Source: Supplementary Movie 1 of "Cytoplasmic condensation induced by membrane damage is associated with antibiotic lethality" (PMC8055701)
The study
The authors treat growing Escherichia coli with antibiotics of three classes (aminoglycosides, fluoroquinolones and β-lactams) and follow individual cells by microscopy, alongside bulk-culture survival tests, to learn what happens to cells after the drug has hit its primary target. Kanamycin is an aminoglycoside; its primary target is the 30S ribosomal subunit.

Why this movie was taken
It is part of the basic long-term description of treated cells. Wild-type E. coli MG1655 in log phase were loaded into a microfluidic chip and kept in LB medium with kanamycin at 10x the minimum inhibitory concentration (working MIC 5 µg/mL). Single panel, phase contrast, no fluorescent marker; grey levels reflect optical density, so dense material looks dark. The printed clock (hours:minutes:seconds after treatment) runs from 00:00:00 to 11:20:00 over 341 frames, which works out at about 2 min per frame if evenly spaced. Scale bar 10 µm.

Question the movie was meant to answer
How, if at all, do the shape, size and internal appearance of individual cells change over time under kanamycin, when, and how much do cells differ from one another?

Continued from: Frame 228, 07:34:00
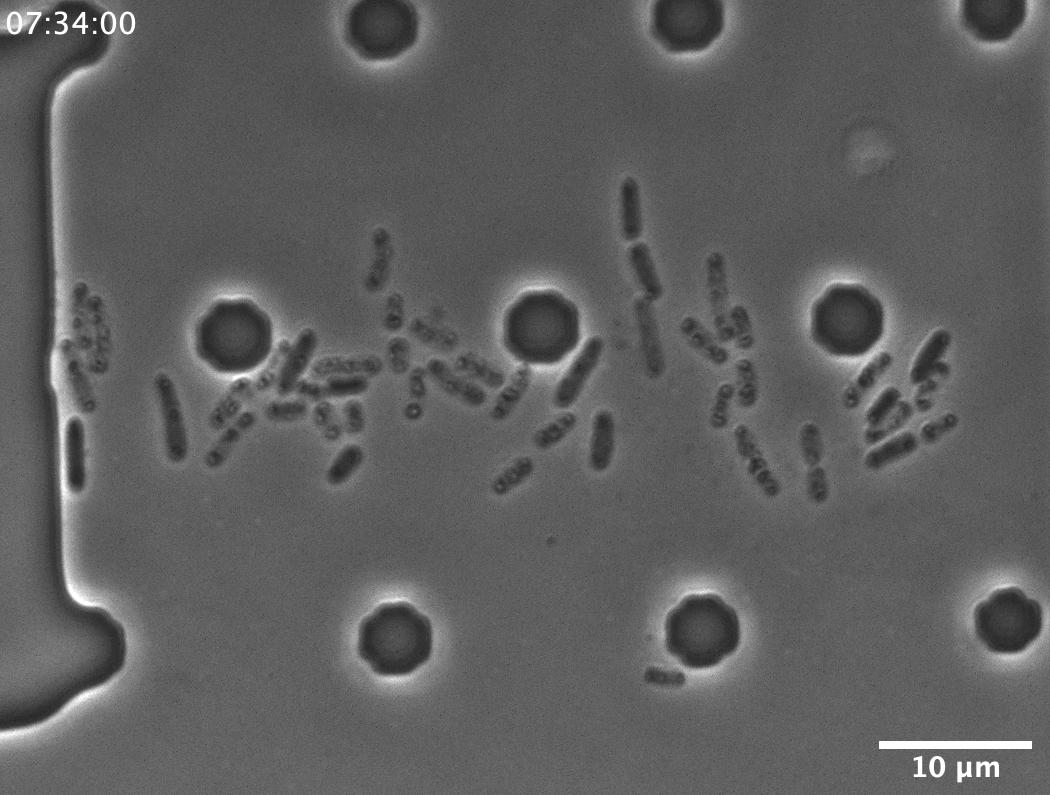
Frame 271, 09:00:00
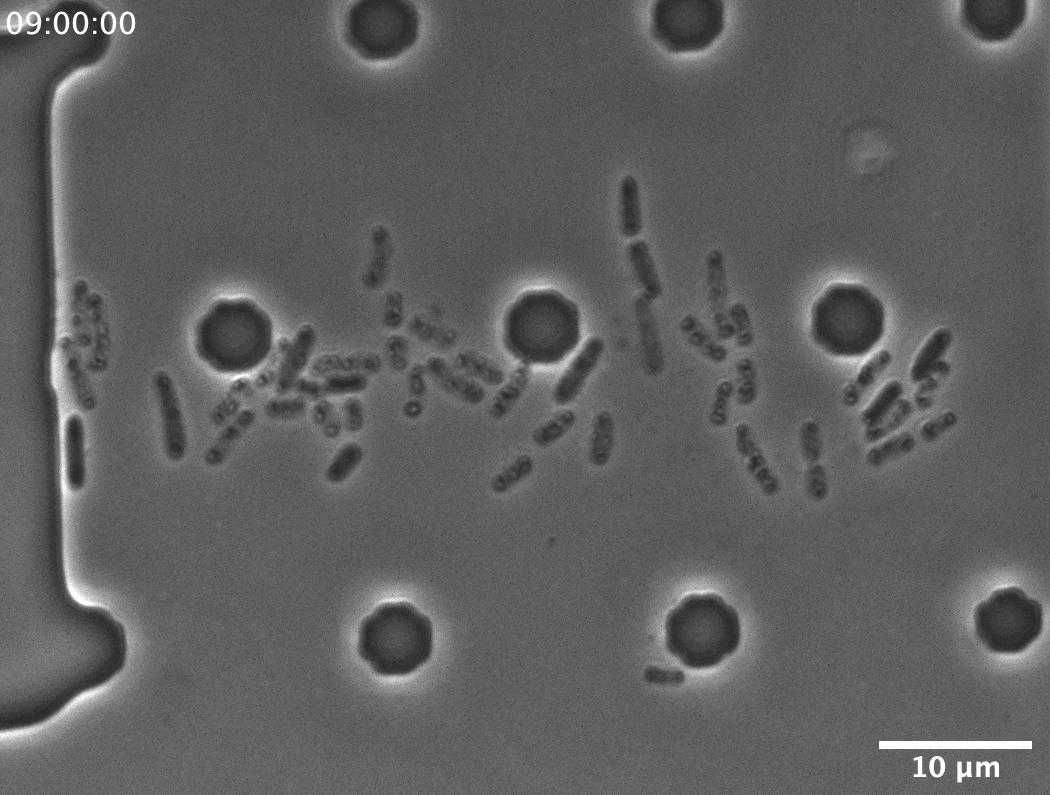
Fewer cells are failing now, while one dense cell repeatedly contracts and recovers. The rod beside the central pillar pulled into two dark ends around a light gap at 08:10–08:14, filled out again, contracted from 08:26 to 08:56, and was whole and paler at 09:00. Each switch took only one or two frames, and the rod outline shortened by only a few per cent. This looks like a protoplast retracting inside its wall and re-expanding, so the inner membrane probably still acts as an osmotic barrier and can recover from brief failures. Neighbouring cells did not change in step, which argues against a shift in the medium or in focus; rolling of the rod remains possible.

The short rod below the central pillar, already shrunken and paling, became finely mottled by about 07:48 and ended near 3.4 µm, from 3.9. Because it shrank before turning granular, the reverse of the banded rod, water loss and uneven condensation are probably separate results of the same membrane damage. The lowest rod of the right cluster, already pale and spotted at 07:34, kept fading and shortened by roughly 10%.

Already-emptied cells barely changed. The wall-side rod and the open-medium pair remain dense and do not grow.

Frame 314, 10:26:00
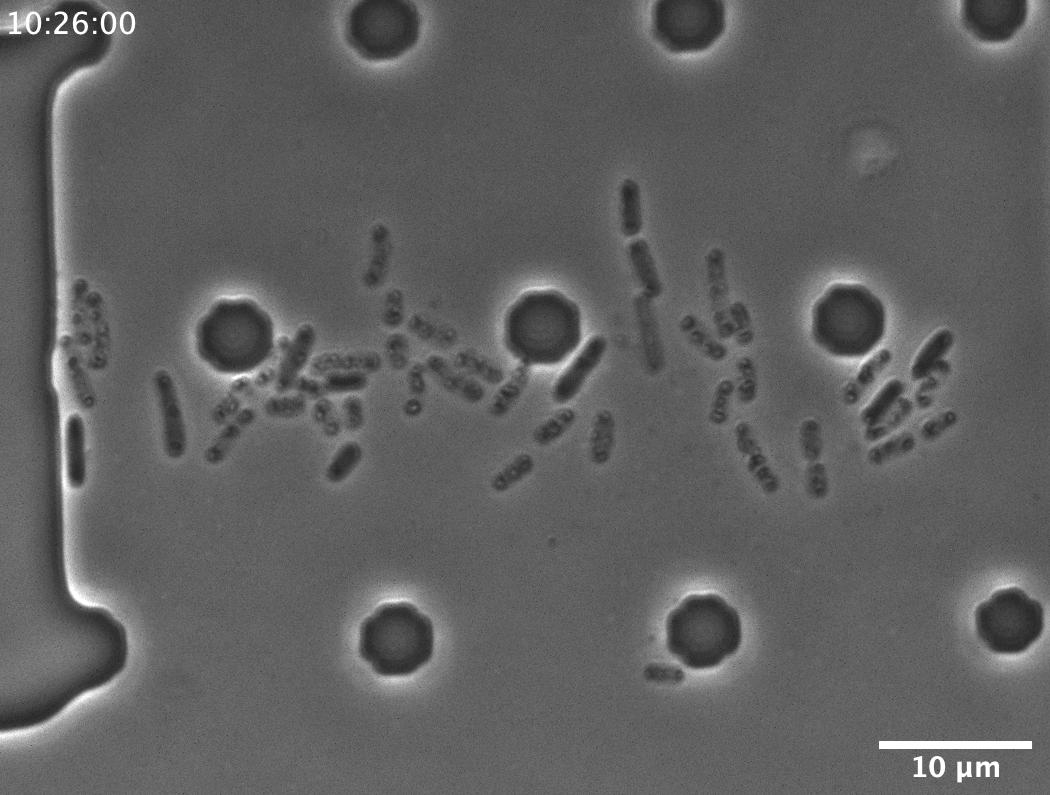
The population has nearly reached a standstill: I see no clear new collapse, growth or division in these 86 minutes. The wall-side rod, the lower cell of the open-medium pair and the short rod below the left cluster keep their dense cytoplasm and nearly constant lengths, while the upper cell of the pair shortened slowly by about 7% without paling. Their envelopes therefore still retain most of their macromolecules, although translation is presumably blocked. They may have taken up less drug or suffered less membrane damage, but dormant and dead-but-intact cells would look the same here.

The rod beside the central pillar contracted once more, from about 09:02 to 09:14, then filled its outline again and ended dense and near full length. An hour or more after its longest contraction it still has not collapsed, so that step does not commit a cell to emptying.

The collapsed cells keep their length and much the same pattern of lumps and light pockets. Freely diffusing protein would mix along a rod within seconds to minutes, so the remaining material is probably aggregated, gelled or trapped in compartments within a persistent wall.

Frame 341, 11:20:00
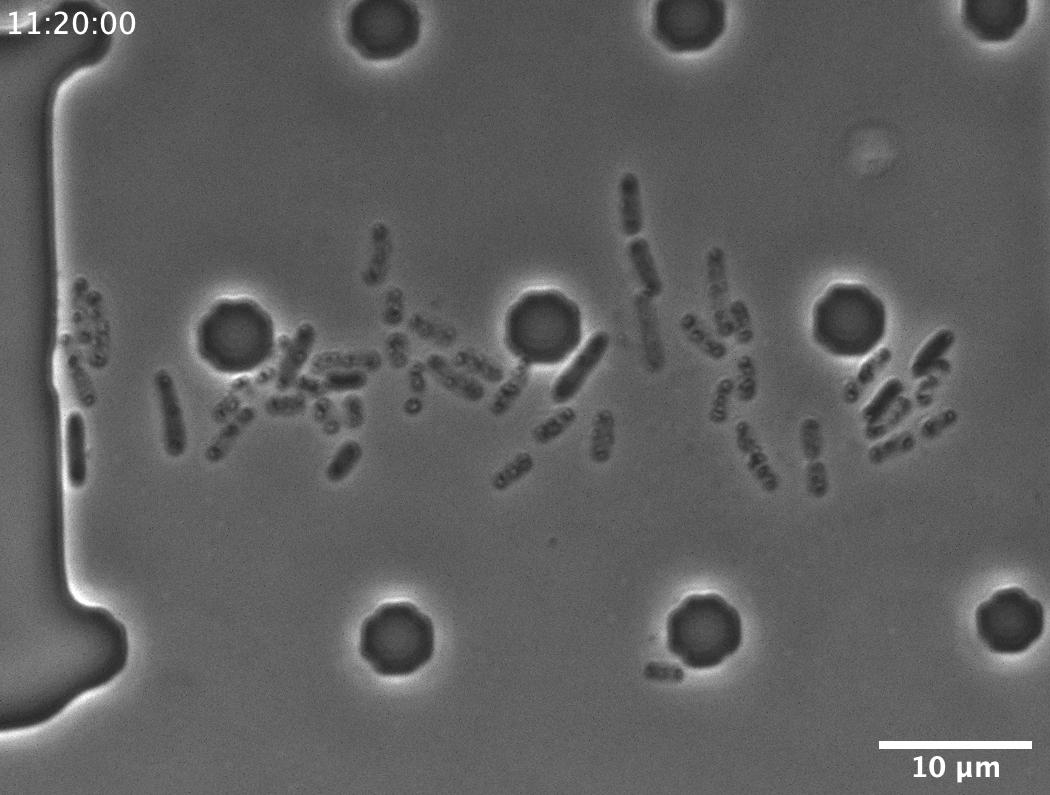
The population stays in its two end states: stalled cells that have kept their cytoplasm, and collapsed cells whose walls hold the remnants. I see no new collapse or division over these 54 minutes. The wall-side rod and the short rod below the left cluster remain dense, while collapsed cells keep their length, lumps and light pockets. Such persistence suggests that little lytic activity is dismantling their walls.

The upper rod of the open-medium pair is the exception. Between 11:10 and 11:12 its free end moved outward in one step, lengthening it by about 9%, back to roughly its 09:00 length. It then paled over the next 8 minutes, leaving its ends darker than its middle. Growth cannot be this fast, so the cell probably took up water suddenly and re-expanded, perhaps with some leakage; a sudden tilt of the rod is possible, but the continued paling would not follow from it alone. The movie ends too soon to show whether it recovers or collapses.

Across the movie, growth arrest came hours before most collapses, and collapse times varied widely. Blocked translation probably sets up slow, uneven envelope and cytoplasmic failure, but phase contrast cannot show its cause or which dense cells are alive.

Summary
*E. coli* growth couples protein synthesis to wall insertion and division, with turgor held by an intact membrane inside the sacculus. Kanamycin blocks the 30S subunit, and here growth failed long before most cell bodies did. Cells elongated by 14–23% in the first 8 minutes and were dividing; most had nearly stopped elongating by about 16–22 minutes, and committed septa finished soon after.

From about 1:06–1:16, individual rods shortened, paled and usually became granular. Roughly half had changed by 4:42 and most by 7:34. None visibly bulged or burst, and their outlines persisted, suggesting turgor and cytoplasm were lost through a damaged membrane inside a lasting wall. Some cells became banded before shrinking (bottom of the right-hand chain, 5:54–7:06), others shrank first (short rod below the central pillar, from about 6:10). One dense rod beside the central pillar contracted and recovered several times. Few cells changed after 9:00. At 11:20 roughly ten remained dense. The membrane damage is inferred, not seen.

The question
Yes, cells change strongly: after early growth and division, most shorten (often by 15–25%), lose optical density and develop dense lumps beside light pockets, while remaining rods. Differences between cells are large: failure begins anywhere from about 1:06 to beyond 7:00, the main fading takes from about 35 minutes to two hours, and a minority stay dense throughout. A few dense cells even lengthened late; the short wall-side rod gained about 18% between 3:16 and 6:08. The frames at 0:22, 4:42, 7:34 and 11:20 show this best. The movie answers the descriptive question clearly, but the cause only partly: it has no untreated control, membrane or viability marker, covers one field, and cannot tell voids from aggregates or live dense cells from dead ones. In the study's movie of kanamycin with glutathione, cells in a similar pillared chip kept dividing for almost five hours, so the chip alone is unlikely to explain the arrest.

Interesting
1. Contraction can be reversed. The rod beside the central pillar split into dense halves around a light gap and filled out again at 4:42–5:12, 8:10–8:56 and 9:02–9:14, while its neighbours did not change in step; it was still dense at 11:20. The upper open-medium rod re-expanded in one step at 11:12. This suggests membranes that can fail briefly and recover. High confidence in the reversals, moderate in plasmolysis as the cause; test with cytoplasmic GFP plus membrane and membrane-potential dyes.

2. Sisters often fail apart. Both cells of the open-medium pair stayed dense, and the pair beside the curved rod faded within about 20 minutes of each other. Yet the sisters beside the central pillar failed over 1.5 hours apart, the lowest pair of the right cluster about 4 hours apart, and of the bent pair below the left cluster one cell collapsed by 6:08 while the other never did. Shared inheritance therefore does not fix the time of failure. Moderate confidence, from six pairs; test by lineage tracking with labelled aminoglycoside.

3. Collapsed cells keep their lumps and light pockets for hours (7:34 to 11:20), suggesting gelled, aggregated or membrane-enclosed material. The long open-medium rod instead became evenly pale after releasing a smudge, so what is retained may differ. Moderate confidence in the persistence, low in its nature; test with photobleaching recovery, an IbpA aggregate reporter, DNA stain and cryo-electron tomography.

